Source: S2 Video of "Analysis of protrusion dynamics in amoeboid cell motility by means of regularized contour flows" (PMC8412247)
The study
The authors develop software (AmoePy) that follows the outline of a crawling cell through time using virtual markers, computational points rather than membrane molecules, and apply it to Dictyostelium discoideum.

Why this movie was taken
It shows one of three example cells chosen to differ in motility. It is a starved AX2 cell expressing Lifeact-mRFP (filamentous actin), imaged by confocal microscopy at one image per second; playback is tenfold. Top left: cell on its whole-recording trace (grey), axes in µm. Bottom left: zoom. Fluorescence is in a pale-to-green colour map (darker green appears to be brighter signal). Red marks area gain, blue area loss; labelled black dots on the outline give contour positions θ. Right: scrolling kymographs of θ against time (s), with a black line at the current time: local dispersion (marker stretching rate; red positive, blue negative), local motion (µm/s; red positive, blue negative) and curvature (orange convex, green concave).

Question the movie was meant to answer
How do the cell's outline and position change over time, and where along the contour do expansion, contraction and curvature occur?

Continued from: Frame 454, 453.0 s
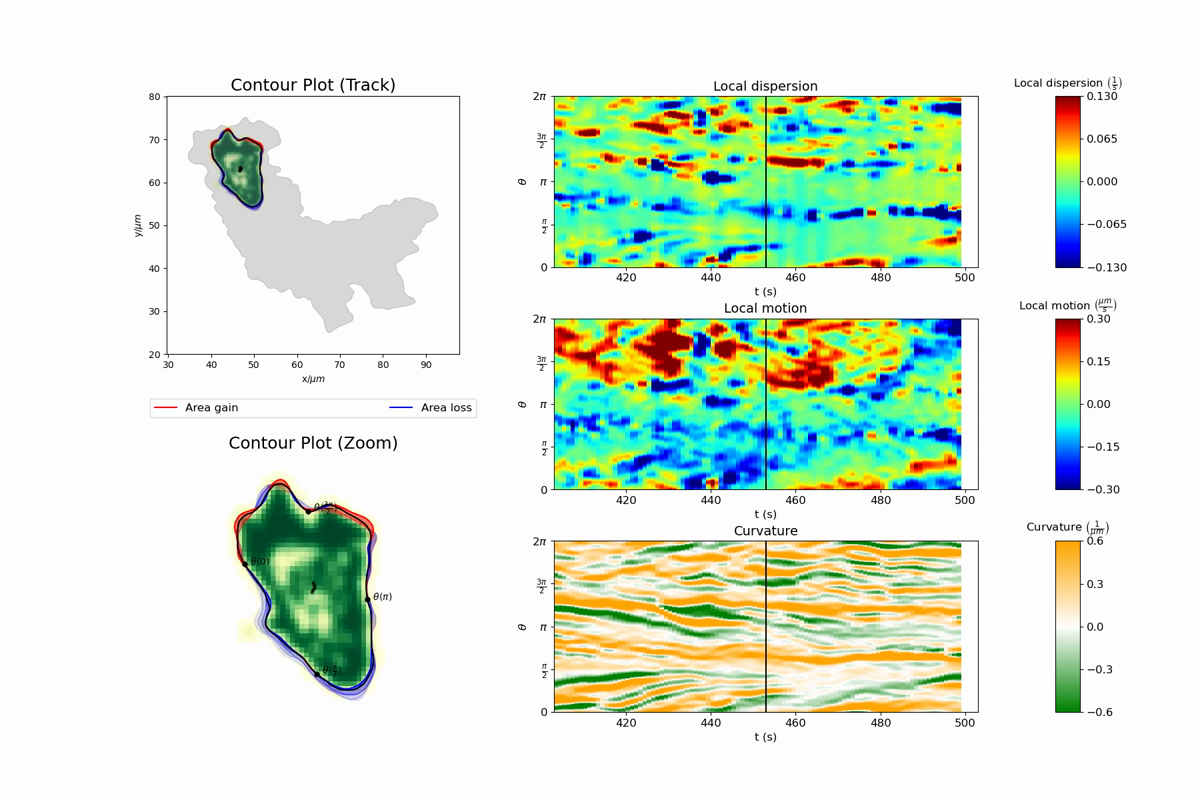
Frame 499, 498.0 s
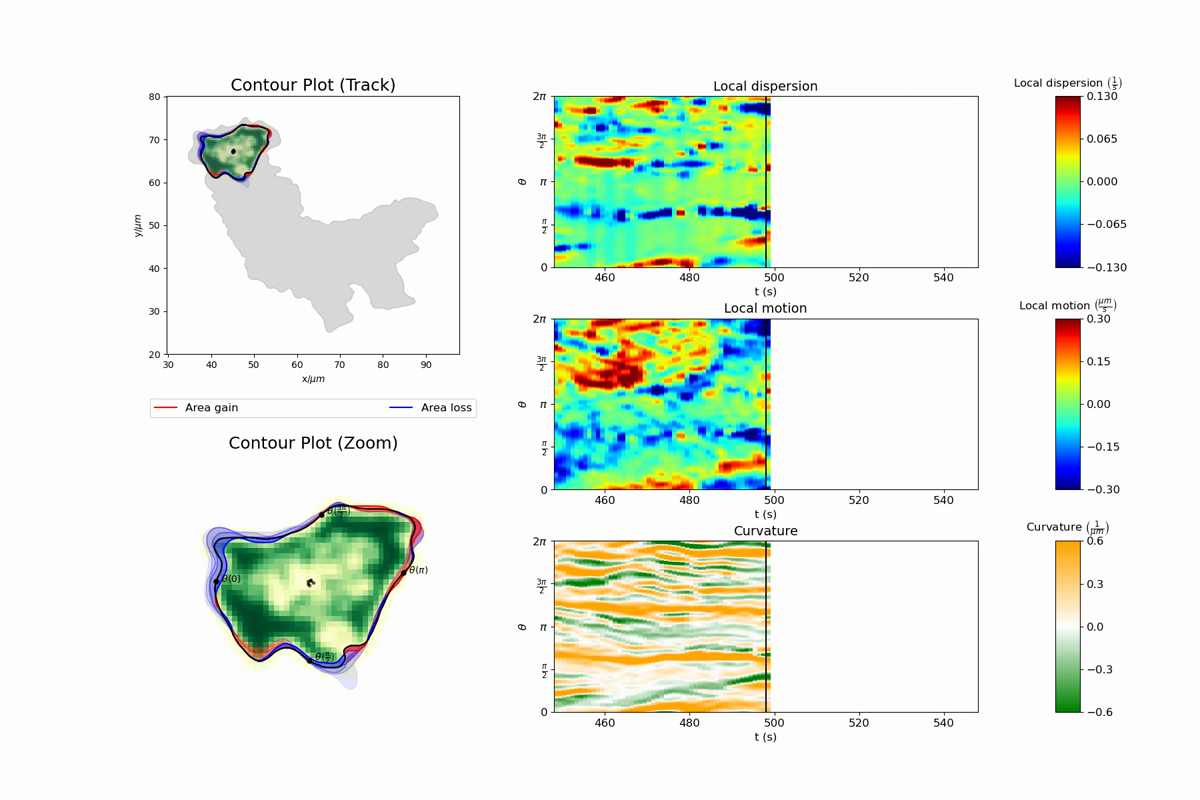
The cell breaks up its long-held axis by spreading its front sideways into two lobes, then begins to turn. From 453 to 468 s the pointed tip withdraws. The shoulder between π and 3π/2 surges above 0.3 µm/s with markers stretching, and θ = 0 also extends, making the cell triangular, with a thick F-actin band along its front. This fits assembly spreading both ways along an active edge.

The shoulder retracts first, by 483 s, while θ = 0 advances until about then. From about 485 s the edge between 3π/2 and θ = 0 pulls back, and new gain fills the flank between 0 and π/2, as the kymographs suggested. The tail thins to a spike and collapses after 490 s with strong marker compression.

By 498 s the pale interior has widened and the frontal F-actin band has broken up, leaving rich corners, two of them gaining area. The centroid has moved 4-5 µm but slows. The kymograph data end at about 499 s, leaving the new direction unresolved; over the recording, polarity has been repeatedly renegotiated between local protrusions, even after nearly two minutes of persistence.

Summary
This starved Dictyostelium cell crawls by settling contests between local, F-actin-rich protrusions. Known Arp2/3-driven assembly probably pushes the fronts and myosin II probably contracts the losers; neither is labelled.

The cell began polarised but dismantled its tail by about 39 s and became two-ended. It stretched to roughly 30 µm by 80 s, then withdrew one arm at 83-97 s; its outline area fell by about 40% between 72 and 100 s. New fronts arose on different sides until about 156 s, and a second tug-of-war ended with an arm collapsing at 231-242 s.

From about 272 s a broad front around 3π/2-2π and a contracting opposite rear carried the cell steadily. Advance migrated around the cortex from about 321 s, polarity reversed briefly near 349 s, and the former axis returned by 372 s. It lasted until about 485 s, when the front split and retracted while a new flank advanced. The centroid ended about 43 µm from its start, by a bent route.

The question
The movie answers this clearly for outline and position, but only partly for mechanism. Gain comes in shifting bursts: at 137 s around 3π/2-2π, at 260 s near 3π/2, and at 349 s on the former rear, from θ = 0 through π/2 toward π. Loss concentrates at tails and abandoned arms (0-39, 83-97 and 231-242 s), with marker compression; stretching often accompanies fast protrusion. Gain and loss need not balance: the outline area ranges from about 145 to 250 µm², so spreading and shrinking overlie travel. Convex tips and corners alternate with concave flanks, and these features drift as lobes form and are absorbed. The cell advances when gain and loss oppose each other (272-308 and 404-453 s) and nearly stalls when its ends compete (156-219 s). The jump at 109-113 s is probably a tracking error in its size and shape, though F-actin soon fills its corner, so a smaller real protrusion may lie beneath it.

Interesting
1. Arms fill with F-actin as the pale interior withdraws, around their retraction (83-97 and 222-242 s). A contracting cortex may squeeze cytoplasm out before adhesions yield. Elsewhere, Dictyostelium pseudopods that are later retracted first lose F-actin, pause, then gather myosin shortly before retraction (PMC7877599), so whole arms may collapse differently. My confidence is moderate, since the large loss of outline area suggests material leaves the confocal plane, and thin arms or focal shifts could look alike. Volumetric imaging of Lifeact with a cytosolic marker and GFP-myosin II, plus myosin II-null cells, would test this.

2. The front around 3π/2-2π resumes after pauses (437 s) and even after the brief reversal (349-372 s). Other work on Dictyostelium describes a memory of pseudopod position lasting about 20 s, linked to SCAR/WAVE and branched F-actin, and a polarity memory of about 2 minutes, linked to cGMP and myosin (PMC7877599). The pauses fit the first and the returning axis could fit either. My confidence is low to moderate, because chance could return a front there and one cell cannot separate them. Biosensors, many cells and transient latrunculin treatment could.

3. Advance, then retraction, travels around the edge (321-366 s), so polarity can reverse partly by rotation. This could reflect a travelling actin or signalling wave. The edge movement is clear, but the wave is a guess. TIRF imaging of actin with Ras or PIP3 reporters would show whether signalling precedes edge movement.

